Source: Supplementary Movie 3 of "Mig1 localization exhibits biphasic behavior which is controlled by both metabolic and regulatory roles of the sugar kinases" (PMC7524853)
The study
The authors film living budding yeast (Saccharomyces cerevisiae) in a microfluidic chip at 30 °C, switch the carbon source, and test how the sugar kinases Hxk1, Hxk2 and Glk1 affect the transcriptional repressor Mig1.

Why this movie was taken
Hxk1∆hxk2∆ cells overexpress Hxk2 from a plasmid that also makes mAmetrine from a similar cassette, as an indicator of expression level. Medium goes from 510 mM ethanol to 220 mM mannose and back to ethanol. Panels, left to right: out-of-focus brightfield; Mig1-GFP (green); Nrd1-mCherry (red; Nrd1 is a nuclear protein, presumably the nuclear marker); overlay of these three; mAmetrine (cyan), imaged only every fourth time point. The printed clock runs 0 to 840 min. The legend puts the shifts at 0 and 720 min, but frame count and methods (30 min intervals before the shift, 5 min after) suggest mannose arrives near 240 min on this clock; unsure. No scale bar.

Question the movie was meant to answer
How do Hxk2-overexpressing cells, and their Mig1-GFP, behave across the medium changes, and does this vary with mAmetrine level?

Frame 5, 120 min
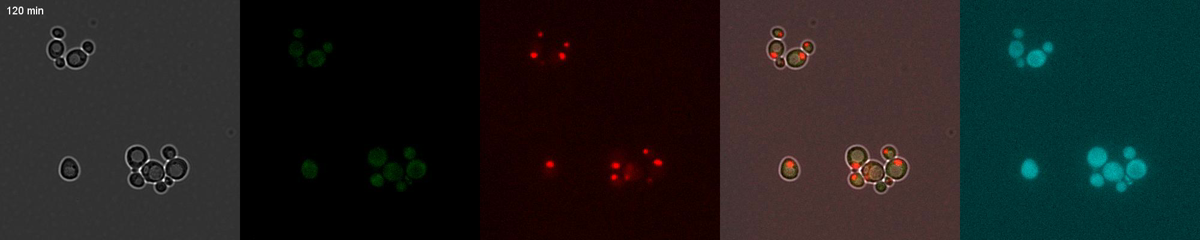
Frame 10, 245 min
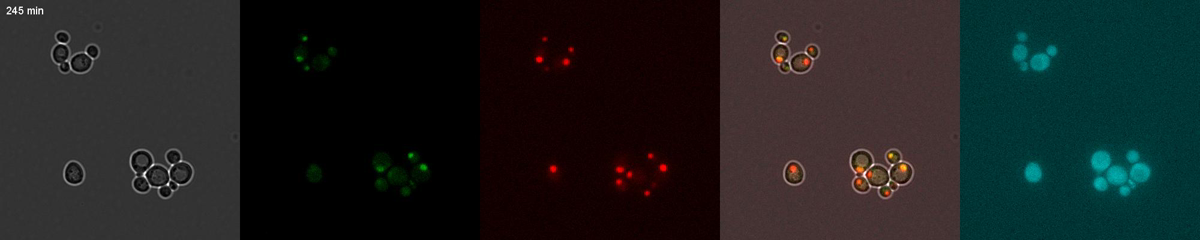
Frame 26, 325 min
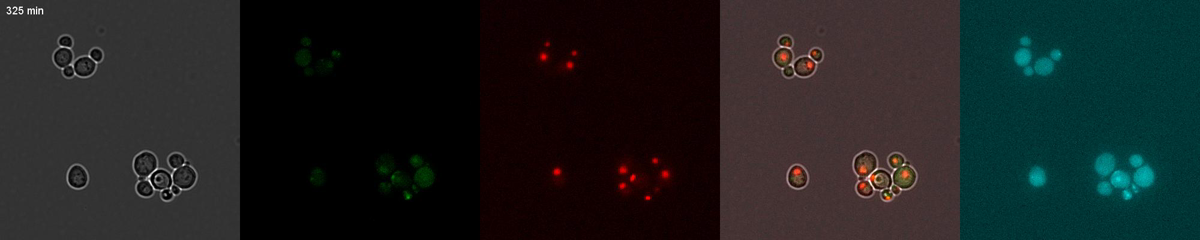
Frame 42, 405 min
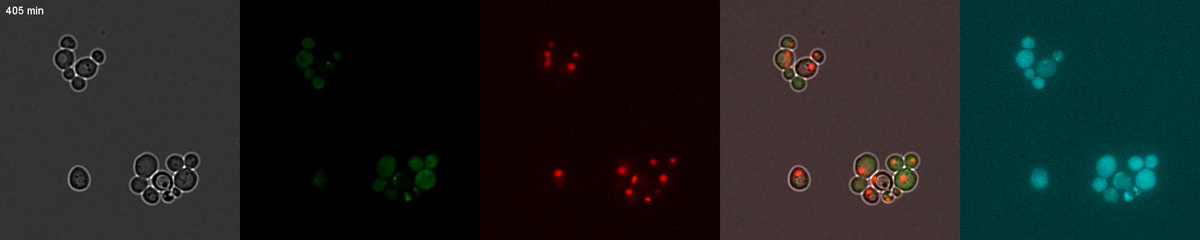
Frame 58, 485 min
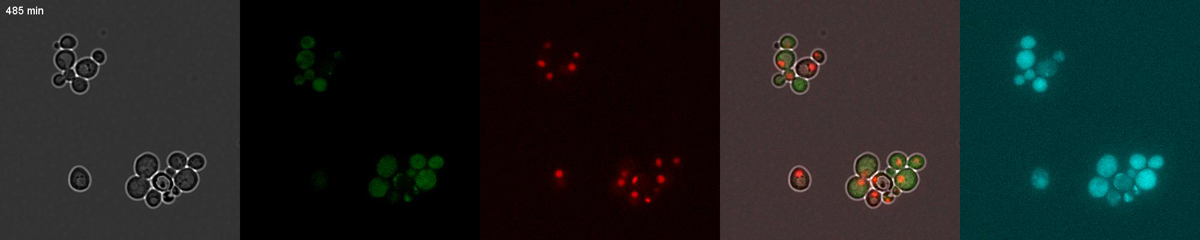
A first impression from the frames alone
The first Mig1 response, within five minutes of mannose, separates later growers from cells that fail. The notes tested mAmetrine as a predictor of fate but not the initial Mig1 response. Cells with clear nuclear Mig1-GFP at 245 min (five strong responders, plus the smaller group's lower-left small cell at about twofold) all belong to the part of the field that later grows or buds. Cells with weak or negligible entry (solitary cell, central cell, the smaller group's right-hand pair, the larger group's bottom cell) do not bud; they collapse, dim or lose nuclear Nrd1. The small daughter of the central cell may be an exception: it looks bright at 270 min and then collapses. Mig1 entry could report whether a cell can take up and use mannose from the start, or could simply mark cells already unwell on ethanol. The failing cells started slightly brighter in mAmetrine, so too much Hxk2 overloading early sugar phosphorylation is another possibility. The association is seen; the cause is inference, and there are few cells, some of them related.

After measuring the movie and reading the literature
Early repressor surge marks yeast that later grow
In one field of 12 yeast cells making too much hexokinase 2, the six whose Mig1 protein rushed strongly into the nucleus within five minutes of mannose later grew and the six with a weak rush failed, but the same rule broke down in a sister movie with hexokinase 1.

The tests needed to name a cause (a second Hxk2 field, blind lineage-grouped scoring, ATP or pH sensors) could not be run, and the one comparison available, the Hxk1 movie, does not support a general rule. What follows is an association in one field.

When yeast leave ethanol for a fermentable sugar, the Snf1 kinase is shut off and its target, the repressor Mig1, enters the nucleus. The source paper shows that this first entry needs hexose phosphorylation and, separately, that many cells overexpressing Hxk2 stop dividing or die on mannose. The first reader proposed that the two meet in single cells.

In this field they do. Six of six cells gaining 40-117 display units of nuclear Mig1-GFP between 240 and 245 min later enlarge or bud; six of six gaining 7-20 stall, dim or collapse. The gap survives normalising for each cell's GFP. Touching neighbours differ, so uneven medium arrival is unlikely. Weak cells are mostly not silent, and two enter late. The lower-left cell that the note left out also fits. But the twelve cells form about six families, so the real support is modest.

Prior sickness is the obvious dull explanation. During four hours on ethanol the failing cells enlarged at least as much as the others, and no pre-shift marker separates the groups significantly, though brightfield texture leans that way (AUC 0.78, p=0.13). Twelve cells cannot exclude it. Expression does not obviously explain it: mAmetrine is marginally higher in failers, and all twelve sit near 510-670 AU by my conversion.

The Hxk1 movie counts against generality. Among 22 cells the association is loose at 245 min (AUC 0.80, p=0.03) and absent at 250 min (0.52). Eight of 16 growers rose no more than the strongest failer, and four of six failers rose beyond any failer of the main movie. Nor is lingering nuclear Mig1 a clean alternative: late-budding cells also hold it. Three of three wild-type cells respond, with none failing among them to compare.

A plausible, untested reading is that Mig1 entry and fate both report how glycolysis starts. Two start-up fates in isogenic yeast are established for tps1 and wild-type cells on glucose, and the authors invoke a tps1-like imbalance. What remains new is only Mig1's first response as an early sign of fate in these Hxk2 cells. I did not find that in the text or in Figs 2, 3 and S4; Suppl. Figs 3 and 5, which show this experiment, were not available to open and could contain it.

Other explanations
1) Already different or unwell on ethanol (about 25%). Against: radius gain over the ethanol period was not lower in failers (0.18, 0.07, 0.39, 0.49, 0.04, 0.56 px) than in growers (0.00, 0.07, 0.25, 0.20, 0.17, 0.26 px). For: in the main movie three pre-shift markers lean this way without significance (brightfield texture AUC 0.78, p=0.13; mAmetrine trend 0.75, p=0.18; GFP trend 0.69, p=0.31), some failers look granular before the shift, and 12 cells cannot exclude it. None of the three leans the same way in Movie 2 (0.47, 0.40, 0.29). 2) Graded Hxk2 overload by expression (about 10% as sole cause): pre-shift mAmetrine medians about 77 in failers vs 72 in growers, p=0.25; correlation with the rise rho -0.28, p=0.37; display-converted pre-shift values about 510-670 AU in all 12 cells. 3) Lineage coincidence, relatives sharing plasmid or age state (about 12%); it certainly inflates the p value. 4) Artefact such as focus, clipping or staggered medium arrival (about 3%): Nrd1 spots are bright in most failers and adjacent cells differ.

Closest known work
Nearest: PMC5349229 (opened; authors' summary of van Heerden 2014). Same: isogenic yeast meeting a sugar surge split into functional and imbalanced fates depending on initial state, seen with a pH reporter. Differs: tps1 and wild type on glucose, flow cytometry, no Mig1, no early signal followed to fate in the same cell. Left as new: only the within-cell link between first Mig1 entry and fate, in 12 Hxk2 cells on mannose. PMC7524853 (source, opened): initial Mig1 amplitude and mannose death, not linked in the text read. PMC13622002 (passages): FBP and membrane-potential signals before a shift predict arrest or recovery (MCC about 0.8); opposite shift, no Mig1 found. PMC5460408 (passages): Mig1 entry depends on glucose transport and varies between cells; no fate found. PMC6211830 (passages): respiratory protein induction predicts escape from lag, over hours. PMC7593968, PMC6206404, PMC7815144 (search abstracts only): tps1 collapse and imbalance models.

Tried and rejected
Automatic segmentation merged clusters; hand-placed circles with drift correction were used. Pre-shift mAmetrine, GFP, size, Nrd1, brightfield texture and mAmetrine or GFP trend: none significant in either movie. Ethanol-phase growth: does not favour growers. Amplitude at 250 min in Movie 2: no association (AUC 0.52), and the first-hour maximum is not significant there (AUC 0.75, p=0.08). Persistent nuclear Mig1 as a shared failure mark: at 345 min the index is higher in failers in both movies (AUC 0.08 and 0.20; p=0.014 and 0.033), but not significantly at 290-325 min, growers 17, 21, 22 and 24 of Movie 2 also hold it (1.3-9.1), and the ratio is inflated as failers lose GFP, so rejected. Matching cells to Fig. 3a points: not decidable. Movie 2 cells 2, 7, 8 (shrunken or dead) and 15, 26 (ambiguous) were left out; 3, 6 and 23 kept though uncertain.

